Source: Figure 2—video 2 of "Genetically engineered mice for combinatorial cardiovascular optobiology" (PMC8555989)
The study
The authors build a set of mouse lines that express light-activated effectors or fluorescent calcium sensors in chosen cell types, mainly of the heart and blood vessels, and test each line by imaging tissues in vivo or ex vivo.

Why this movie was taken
It is part of the description of the Hcn4BAC-GCaMP8 line, made to study the cardiac conduction system in development and disease. The calcium sensor GCaMP8 (green, brighter when calcium rises) is under control of the Hcn4 locus, a pacemaker channel gene, to target conduction system cells. The caption gives a heart from an E13.5 mouse embryo; no optical stimulation is described for it. Single green panel, with no structure labels, clock or scale bar in the frames seen. Frame interval and scale are not stated. A dark strip along the bottom of the last frame is unexplained. Identification rests on file name and caption; the paper's Discussion also cites this video number for a different experiment (an effector/sensor cross), so some doubt remains.

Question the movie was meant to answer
Does GCaMP8 fluorescence change over time in the embryonic heart, and if so, where and in what pattern?

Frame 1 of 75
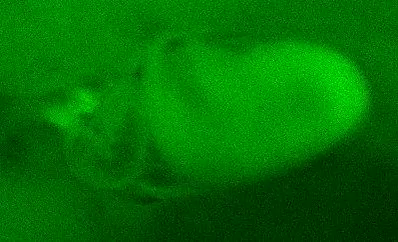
This is a mouse heart at E13.5, when septation is nearly complete and the beat is already paced by the sinus venosus and the forming sinoatrial node. In such hearts, HCN4 current and calcium cycling bring pacemaker cells to threshold. Excitation then crosses the atria through gap junctions, slows at the atrioventricular junction and enters the ventricles through the immature trabecular conduction network. In each activated myocyte, calcium enters through L-type channels and triggers further release from the sarcoplasmic reticulum, driving contraction. GCaMP8 under Hcn4 control should report these transients wherever the locus is active, so the movie asks which regions cycle calcium, and in what order.

The large, smooth, blunt-ended chamber is probably the ventricular mass, brightest toward its presumed apex. The dimmer, thin-walled sac beside it is probably an atrium, and the compact bright patch at its far edge could be sinus venosus or nodal tissue, where Hcn4 is normally strongest at this age; no labels confirm this. One frame cannot separate high calcium from high sensor expression, thicker tissue or autofluorescence. The ventricular glow therefore does not yet show an active calcium transient, and the heart's phase in the beat remains unknown until the signal changes.

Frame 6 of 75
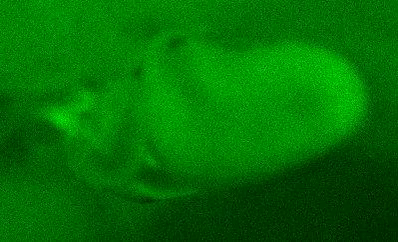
The heart is probably passing from the end of one ventricular calcium cycle into the next inflow and atrial activation. GCaMP8 fades across the ventricle, by roughly a tenth at the apex and less toward the base, which fits calcium being pumped back into the sarcoplasmic reticulum by SERCA and out of the cell by sodium-calcium exchange. Part of the earlier ventricular glow may therefore have been a declining transient over a steady baseline.

At the presumed inflow end, the two parts of the bright patch behave differently: the inner lobe dims and the outer one brightens, most clearly by this frame. The atrial wall and a small spot and thin strip beside the atrioventricular groove begin to brighten in the same frame, so outer lobe and atrium appear to start together at this sampling. That would fit pacemaker tissue firing and exciting the atrium before the ventricle. However, the atrial outline and the groove also change shape slightly, so contraction moving tissue into focus could add to this; a spreading wave is not yet shown.

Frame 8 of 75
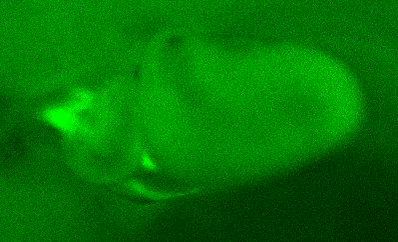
The presumed pacemaker tissue at the inflow end now appears to be in a strong calcium transient. Both lobes of the patch brighten sharply within two frames, the outer one to detector saturation, so its true peak is hidden. A rise this large in tissue that stays nearly in place favours calcium release, strengthening the earlier suggestion of firing.

The atrial wall joins in, gaining about a third near the patch and rather more toward the ventricle since the start of the rise, and the spot and strip beside the groove flare. These could be atrioventricular junction myocardium or sinus venosus tissue lying in the groove; a HCN4-positive continuity between sinus venosus and atrioventricular canal is known from embryonic hearts (PMC4459851). Patch, atrium and groove rise in the same interval, so their order is unresolved.

The ventricle shows no new transient. Its tip is instead drawn toward the atrium by about 2% of ventricular length while the opposite flank bulges outward. With ventricular calcium low, this is probably passive, as if the contracting atrium pulls on the base and perhaps fills the chamber, and it explains most of the dimming at the tip.

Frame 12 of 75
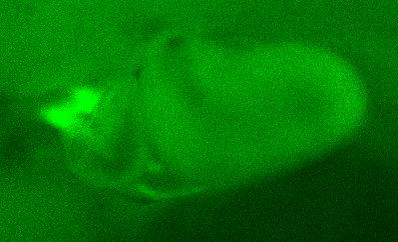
The presumed pacemaker tissue stays in high calcium and now involves more of the patch. The outer lobe, which led the rise, remains saturated, while the inner lobe climbs to saturation by frame 10 and then widens slightly as the bridge between them fills in. This order fits excitation spreading between coupled Hcn4-positive cells, although the inner lobe could instead be rising more slowly.

The atrial wall and the groove spot do the opposite, the wall facing the ventricle losing more than half of its gain and the spot fading in steps until it is almost gone. Because they fade while the patch is still saturated, their flash was not merely light scattered from it. Calcium there may already be returning to the sarcoplasmic reticulum through SERCA, giving a shorter transient than in the patch. But the spot also shifts toward the ventricle as the atrial wall folds, so loss of focus could contribute.

The ventricular tip springs most of the way back outward, as expected if a relaxing atrium releases it. The ventricle shows no clear calcium rise after the groove flash. Conduction delay or scant ventricular sensor could explain this, and it makes my earlier reading of a declining ventricular transient less secure.

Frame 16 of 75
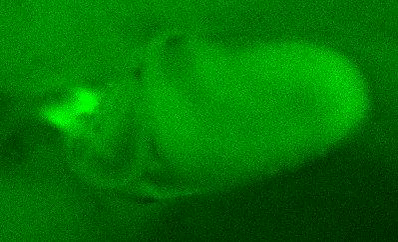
The ventricular myocardium now appears to enter its own calcium transient as the presumed pacemaker tissue recovers. GCaMP8 changes little in the ventricle through frame 14, then by frame 16 rises across much of the chamber, most strongly at the apex. The outline shifts only slightly at the tip, so calcium release explains the broad rise better than motion alone. The lag after the inflow flash fits slow conduction through the atrioventricular junction. Apical breakthrough is known from other embryonic mouse hearts, but the brighter apex here could also reflect more sensor or thicker wall, so apex-first spread is not shown.

In the pacemaker patch, the outer lobe, first to rise, is first to fall from saturation, while the inner lobe stays bright. That order supports sequential activation, with SERCA and sodium-calcium exchange probably clearing calcium. The groove spot is now lost.

My suggestion of scant ventricular sensor now looks unlikely, which makes the early apical fading again plausible as the tail of a previous beat.

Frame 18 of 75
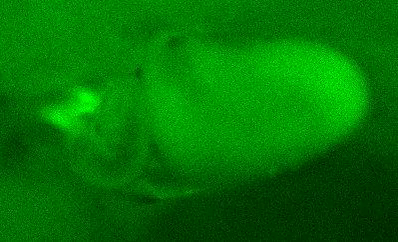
The ventricular myocardium is still climbing into its calcium transient while the presumed pacemaker tissue recovers further. GCaMP8 strengthens over the whole visible chamber, by the largest amount at the apex and along one adjoining flank and by less in the mid-chamber and base. The apex stays nearly in place, so calcium entry and sarcoplasmic reticulum release explain this better than tissue moving into focus. A second successive rise also makes flicker unlikely. The mid-chamber gains less but climbs in the same two steps and in the same proportion as the apex, so no wavefront crossing the surface is resolved; sensor level, wall thickness or curvature probably sets the difference in size.

The basal outline changes slightly, possibly as early contraction, since force follows calcium binding to troponin; strong shortening is not evident.

In the pacemaker patch, the outer lobe dims further and the inner lobe now begins to follow, supporting the sequence seen on the upstroke. Inflow recovery overlapping ventricular rise fits atrioventricular delay, though without a frame interval its duration is unknown.

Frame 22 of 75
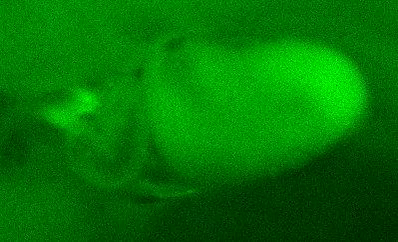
The ventricular myocardium keeps loading with calcium and may be starting to contract. GCaMP8 climbs at each step, most at the apex and its adjoining flank, with smaller gains in the mid-chamber and base. Unlike the patch, the ventricle stays below detector saturation, so its slowing rise is a real approach to a peak. The tip draws in very slightly and the lower flank tucks inward, narrowing the chamber by a few percent, as expected once calcium-bound troponin lets cross-bridges form. Shortening would also thicken the wall and concentrate sensor, so not all of the later gain need be calcium.

This rise has lasted from about frame 14, while the pacemaker patch flared within two frames. A slower ventricular signal could come from summing many cells activated at different times through a thick wall, or from calcium diffusing inward in embryonic myocytes, which are known to lack T-tubules. Neither is tested here.

Both lobes of the patch dim further, the outer one still ahead. Probable pacemaker recovery is therefore well advanced while the ventricle is still rising, which strengthens the case for sequential activation.

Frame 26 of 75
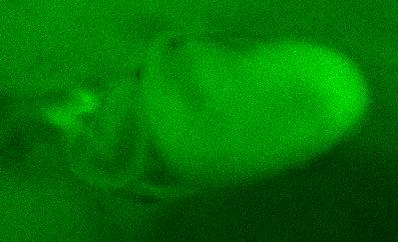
The ventricular myocardium has passed its calcium peak, near frame 22 at this sampling, and is starting to recover. GCaMP8 slips a little by frame 24 and then falls clearly by frame 26, fastest on the flank and inner wall next to the apex. The mid-chamber loses less, and the rim at the very tip keeps most of its gain. SERCA uptake and sodium-calcium exchange probably drive the fall, with the sensor's own calcium unbinding perhaps slowing its apparent course. The apical rim may clear later than the wall beside it, or may stay bright because more sensor or wall is seen edge-on there.

The tip eases outward slightly, as early relaxation would produce, but the lower flank re-expands only a little, so mechanical recovery is incomplete or lags calcium. Wall thinning or focus shift could contribute to the dimming. This fade resembles the one at frame 6, strengthening its reading as a previous beat's tail.

Both lobes of the presumed pacemaker patch keep dimming, with no new firing. The atrial folds become more distinct and the groove strip fades, probably through tissue movement as the atrium refills or is pulled by the ventricle.

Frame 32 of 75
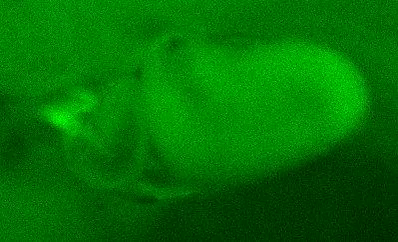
The presumed pacemaker tissue seems to be starting a new beat while the ventricle is still clearing calcium from the last one. The outer lobe of the inflow patch fades to a low through frame 30, then brightens sharply by frame 32, while the inner lobe remains dim. The outer lobe also led the inner one in the first flare, near frame 6, so repeated priority suggests that the leading pacemaker site lies in or nearer to it, with HCN4 current and calcium cycling probably bringing those cells back to threshold. The lobe and the ventricular tip barely move, which favours a calcium rise over a focus shift. The two onsets are about 25 to 26 frames apart, one candidate cycle length.

The atrial wall and groove spot have hardly risen, although the outer lobe is already further up its rise than at frame 6, when both were rising with it. Excitation may be taking slightly longer to leave the pacemaker tissue in this beat.

GCaMP8 keeps falling at the ventricular apex, more slowly towards the end, as expected when calcium nears its diastolic level. This pairing of apical decline with outer-lobe firing matches frame 6 and supports reading that fade as a previous beat's tail.

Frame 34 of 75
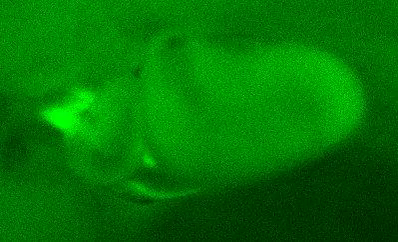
The heart now repeats the inflow activation of the previous beat. The outer lobe of the presumed pacemaker patch reaches saturation within two frames of its rise, and the inner lobe brightens behind it without yet saturating. This second outer-to-inner sequence supports spread from a leading site through gap-junction-coupled cells, though a slower rise in the inner lobe remains possible.

The atrial wall brightens by about a quarter all the way from the patch to the groove, the spot beside the groove reappears and the atrial end of the strip strengthens, as they did around frame 8. They therefore recur about 26 frames apart, which makes chance flicker unlikely. It does not exclude focus shifts, because contraction is also locked to the beat and the atrial folds move here. Scattered light from the saturated lobe could add to the glow nearest the patch.

The ventricular tip is again drawn toward the atrium with no calcium rise behind it, so the ventricle is probably still in diastole and being pulled by atrial shortening. That movement accounts for most of the dimming at its edge.

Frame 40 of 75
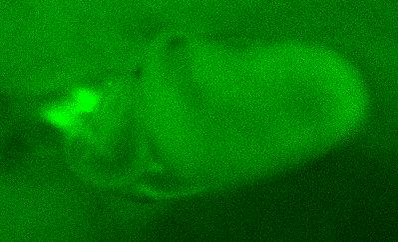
The presumed pacemaker tissue completes a second outer-to-inner calcium sequence. GCaMP8 stays saturated in the outer lobe through frame 36, then starts to fall as the inner lobe becomes most fully saturated by frame 38 and stays high. The leading cells are probably already clearing calcium through SERCA and sodium-calcium exchange while the inner ones are near their peak.

The groove spot and the atrial wall, both rising by frame 34, peak at frame 36 and fade sharply by frame 38, while the patch is still saturated. The atrium therefore has its own brief signal rather than just reflecting light from the patch. The spot's peak precedes the inner lobe's, so the inner lobe may not simply lie on the route to the groove; it could instead rise more slowly. The spot shifts toward the ventricle as the atrial folds move, so a change of focus may shorten its apparent transient.

The ventricle shows no new transient. Its tip is drawn furthest toward the atrium at frame 36, with the atrial peak, and returns outward by frame 40. That timing suits passive recoil as the atrium relaxes, after a contraction that may have added to ventricular filling.

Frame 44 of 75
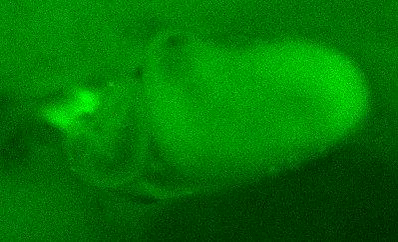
The second beat has now reached the ventricular myocardium. GCaMP8 edges up by frame 42 at the apex, flank and mid-chamber alike, then rises strongly by frame 44 across most of the chamber, with the largest gain at the apex and its adjoining flank. The tip stays nearly in place, so calcium entry and sarcoplasmic reticulum release explain this better than motion. Each region has made about a quarter of its frame 44 gain by frame 42, so the visible surface appears to activate almost together at this sampling and an apex-first order is not supported. Voltage mapping at E14.5 shows two breakthrough sites near the apex in sinus rhythm (PMC6331446), which spread within one image here would hide.

Ventricular onset follows outer-lobe firing by about 10 frames in the first beat and nearly 12 in this one, but follows the atrial wall by about 10 in both. That supports one-to-one atrioventricular conduction with a steady delay, rather than an independent ventricular rhythm, with the extra time spent before the atrium.

In the presumed pacemaker patch, the outer lobe keeps dimming and the inner lobe now begins to follow, as in the first beat. The groove spot is largely lost again.

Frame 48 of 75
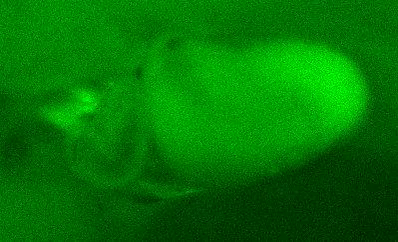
The ventricular myocardium keeps loading with calcium and is probably near the peak of its second transient. GCaMP8 climbs in both steps, most at the apex and adjoining flank, while mid-chamber and base gain less. The signal again stays below saturation, so the slowing of the climb is real. This matches the first beat at frame 22, about one cycle ago, so the slow rise and apical dominance are repeatable. Fixed differences in sensor level or wall thickness would repeat too, so the match does not prove that apical calcium is higher.

The lower apical flank tucks inward slightly while the tip hardly moves, as if calcium-bound troponin is permitting modest shortening. The groove strip's ventricular end sharpens and extends, probably because the contracting base pulls it into view.

In the presumed pacemaker patch, both lobes dim further. The inner lobe, no longer saturated, resolves into two foci, perhaps separate cell clusters or a tissue fold, so it may not recover as one unit.

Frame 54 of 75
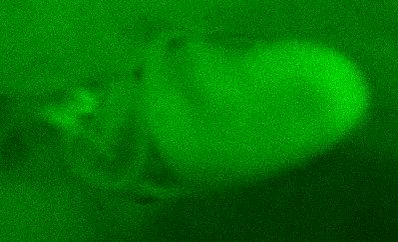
The ventricular myocardium has passed its second calcium peak and is recovering, about one cycle after the first recovery. GCaMP8 stays near its maximum through frame 50, then falls in two steps, probably as SERCA and sodium-calcium exchange clear calcium. The fall is fastest on the flank and inner wall next to the apex, so the bright zone shrinks to a rim at the tip, as it began to do at frame 26. The repeat makes uneven clearance along the apical wall more credible, although more sensor or wall seen edge-on could also keep the rim bright.

The tip and the lower flank ease outward slightly as the signal falls, which fits early relaxation of the modest shortening seen before the peak.

In the presumed pacemaker patch, both lobes fade and the inner foci become less distinct, with no new firing. The groove strip's ventricular end is lost again, probably by movement.

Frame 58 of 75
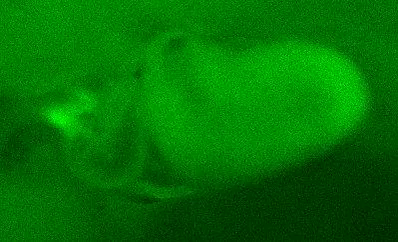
The presumed pacemaker tissue is starting a third beat, again from the outer lobe of the inflow patch. GCaMP8 there falls to its low by frame 56, then by frame 58 jumps about halfway to the saturated level of earlier beats, while the inner lobe stays dim. Onsets near frames 6, 32 and 58 give two similar cycles of about 25 to 26 frames, as expected from one dominant pacemaker site with a steady rhythm, although sampling could hide differences of a frame or two. The lobe shows no gradual climb before the jump. Diastolic depolarization through HCN4 current, and the small local calcium releases known from other pacemaker cells, may therefore be too weak or brief to register here.

The atrial wall and groove spot are still at rest and the ventricular tip has not moved, so the outer lobe brightens before anything downstream contracts, and motion cannot easily explain it.

The ventricular apex keeps dimming, so calcium clearance from the second beat overlaps the new firing. The groove strip sharpens and lengthens, as at frame 32. This change precedes any visible spread from the outer lobe and is more likely movement than activation.

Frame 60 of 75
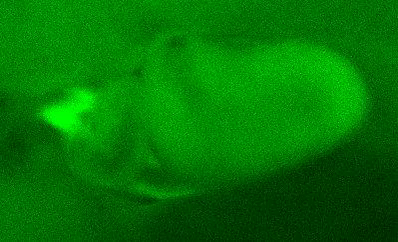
The third beat is now spreading through the presumed pacemaker tissue. The outer lobe passes from a small bright core to saturation across its width, and the inner lobe, dim at frame 58, climbs close to saturation with the bridge between them. Outer-to-inner order has now held for three beats. Recruitment of both lobes within two frames suits an action potential crossing gap junctions and opening calcium channels, with sarcoplasmic reticulum release adding to the rise; calcium diffusing from cell to cell would probably be slower, though the missing time scale prevents a test.

The atrium lags more clearly than before. The patch is at least as far advanced as at frame 34, yet the atrial wall has gained only about half as much and the groove spot is barely visible. Pacemaker firing therefore precedes the atrial rise here, and the time taken to leave the patch seems to be lengthening from beat to beat. Slower conduction at its border, or a leading site slightly farther from the exit, could do this.

The ventricular tip has not yet been drawn inward, so the atrial brightening begins before obvious contraction. The apex dims further, still clearing calcium before its next activation.

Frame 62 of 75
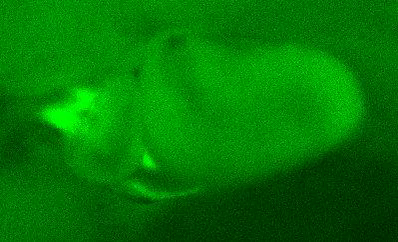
The third beat has now crossed the atrium and probably reached the atrioventricular groove. Between frames 60 and 62 the atrial wall makes most of its rise, and the groove spot jumps from faint to its full brightness, with the strip's atrial end strengthening beside it. With the patch already saturated at frame 60, the order patch, then atrium and groove, is resolved for the first time. If the spot is Hcn4-positive junction myocardium, the arriving excitation would open its calcium channels and trigger release. It also shifts slightly toward the atrium as the dark cleft beside it narrows, so tissue moving into focus still contributes an unknown share.

The inner lobe was already close to saturation before this flare, which weakens my frame 40 suggestion that it may lie off the route to the groove. Scatter from the patch cannot explain most of the atrial glow, because the light haze around the heart had made most of its rise by frame 60.

The ventricular tip draws in by about 2% of ventricular length while ventricular GCaMP8 still fades, so that movement is probably passive pull by the contracting atrium rather than calcium-driven shortening.

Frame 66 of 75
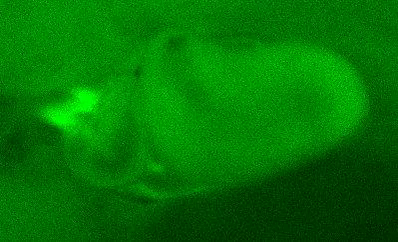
The presumed pacemaker tissue is handing over its calcium peak for a third time. GCaMP8 shrinks back in the outer lobe from frame 64, while the inner lobe stays at its saturated plateau. The first cells to fire are therefore also first to recover, probably through SERCA and sodium-calcium exchange. This timing falls about one cycle after the same handover near frame 38.

The spot beside the atrioventricular groove fades in two steps and shifts toward the ventricle as the atrial folds reappear, and the strip dims with it. The atrial wall dims too, losing about half of its gain or more, although the patch remains bright and the surrounding haze hardly changes. Its glow was therefore its own brief signal, probably an atrial calcium transient shorter than the patch's, with contraction and relaxation changing its shape and focus.

The ventricular tip, drawn inward at frame 62, returns outward without a new calcium rise, as it did by frame 40. That fits release from atrial pull as the atrium relaxes, with ventricular activation still delayed upstream.

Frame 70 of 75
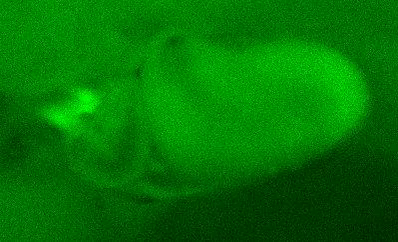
The third beat has now reached the ventricular myocardium. GCaMP8 is still at its diastolic low in every part of the chamber at frame 68, then strengthens across most of it together by frame 70, with the largest gain at the apex and flank. A thin brightening along the tip by frame 68 comes from the last of its outward recoil. The tip barely moves afterward, so calcium entry and sarcoplasmic reticulum release explain the rise better than focus. Most of the visible surface joins between two successive images, so no leading region is resolved.

The ventricle now trails outer-lobe firing by about 13 frames, compared with 10 and 12 in the earlier beats, but trails the atrial wall by about 10 each time, nearly 40% of the cycle. The atrioventricular delay is therefore steady, and the added time lies between pacemaker patch and atrium. Slow conduction through the junction followed by a fast trabecular network would give this pattern; slow sensor or calcium kinetics could lengthen the apparent lag.

In the presumed pacemaker patch, the outer lobe keeps fading and the inner lobe's saturated core shrinks by frame 70. The groove spot is lost again as the neighbouring folds shift.

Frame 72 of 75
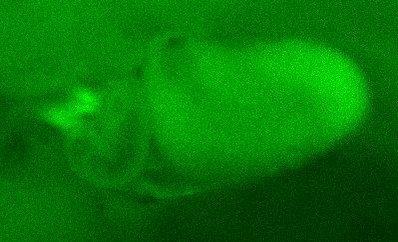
The ventricular myocardium is still climbing into its third calcium transient. GCaMP8 strengthens most at the apex and its adjoining flank, where the bright zone broadens toward the base, while the mid-chamber gains about half as much but keeps pace in proportion, roughly doubling its frame 70 rise as the apex does. The apical outline stays nearly in place, so continuing calcium entry and sarcoplasmic reticulum release explain this better than shortening or focus, and force may still lag calcium.

Most of the visible surface had already begun to rise by frame 70, so this further gain probably reflects slow calcium build-up or sensor binding within activated cells more than new surface recruitment. That makes staggered activation, one of my frame 22 explanations, less likely for the surface, though deeper wall could still be joining.

Both lobes of the presumed pacemaker patch dim slightly further, continuing their recovery. The atrial rim becomes rounder and better separated from the ventricular base, perhaps as the atrium relaxes and refills, although pull from the ventricle could also reshape it.

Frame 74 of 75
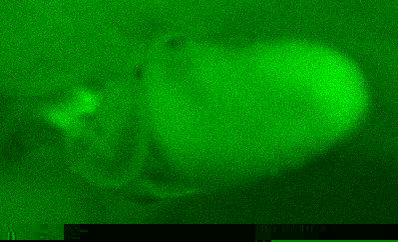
The ventricular myocardium is nearing its third calcium peak and probably starting to shorten. GCaMP8 rises further at the apex and adjoining flank, still below saturation, while the mid-chamber and base gain less, as at frames 22 and 48. The lower apical flank tucks inward a little, narrowing the chamber by a few percent since frame 68, while the tip stays in place. Such modest narrowing is expected when calcium-bound troponin permits cross-bridge cycling, and its continuing after the calcium rise began fits force lagging calcium. Part of it could be the end of the recoil from atrial pull. Wall thickening could add to the late brightening, so not all of it need be calcium.

Both lobes of the presumed pacemaker patch dim again, so inflow recovery overlaps the ventricular peak for a third time. The atrial rim becomes less distinct, probably because the ventricle shifts it.

Three matching cycles support regular one-to-one conduction from inflow through atrium to ventricle. The atrial flash in each beat fills the gap between patch and ventricle, though motion is mixed into it. The third ventricular recovery is not yet visible.

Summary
This E13.5 heart beats as a relay in which presumed pacemaker tissue at the inflow end fires, the atrium follows and the ventricle rises after a delay. GCaMP8 flares in the outer lobe of the inflow patch from about frames 6, 32 and 58, and the inner lobe follows within a few frames. HCN4 current and calcium cycling probably bring the leading cells to threshold, and gap junctions probably recruit their neighbours. The atrial wall then brightens by about a third or more, and a spot beside the atrioventricular groove peaks near frames 8, 36 and 62. Both fade while the patch is still saturated, so they are not just its scattered light, although tissue movement contributes. With each atrial flash the ventricular tip is drawn inward by about 2% of ventricular length and then recoils, probably through atrial pull.

Ventricular calcium rises after frames 14, 40 and 68, almost together over the visible surface and most strongly at the apex, while the patch recovers. It peaks near frames 22 and 48–50 and is still rising at frame 74. Narrowing of a few percent accompanies the later rise. SERCA and sodium-calcium exchange probably drive each recovery, with a rim at the tip staying bright longest. The cycle lasts about 26 frames.

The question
The movie answers this partly. GCaMP8 fluorescence clearly changes, rhythmically: inflow patch (from frames 6, 32, 58), atrium and groove (peaks near 8, 36, 62), then ventricle (rising 14–22, 40–50, 68–74). Frames 40 and 60 show a bright patch with a dim ventricle, whereas frame 74 shows the reverse. Large changes in nearly stationary tissue favour calcium over motion.

The anatomy is unlabelled, so sinoatrial and atrioventricular identities remain inferences. The movie gives a new image only every second frame, about 13 per beat, so spread within the ventricle is unresolved and apex-first activation is not supported. Atrial and groove signals are mixed with movement. Without a frame interval, neither heart rate nor conduction delay can be given in seconds.

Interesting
1. The outer lobe leads the inner lobe in all three beats and recovers first. A stable leading pacemaker site could lie there. I am confident of the order and moderately confident of the meaning. Faster imaging with motion blocked by blebbistatin, voltage mapping, and HCN4, TBX3 and SHOX2 staining would test it.

2. The ventricle shows a broad calcium signal, strongest at the apex, although the line targets conduction cells. Persisting embryonic Hcn4 activity, a dense trabecular network or broader transgene expression could explain it. The signal is clear, its source uncertain. GCaMP8 and HCN4 co-staining in sections, with sensor-negative littermates, would help.

3. The delay from outer lobe to ventricle grows from about 10 to 12 to 13 frames, while the delay from atrium to ventricle stays near 10, almost 40% of the cycle. Excitation may leave the pacemaker tissue more slowly each beat, or start farther from the exit, over a steady atrioventricular delay. Three beats at this sampling make the trend suggestive only, and sensor kinetics affect the absolute lags. Longer, faster recordings with simultaneous voltage mapping or ECG would test it.

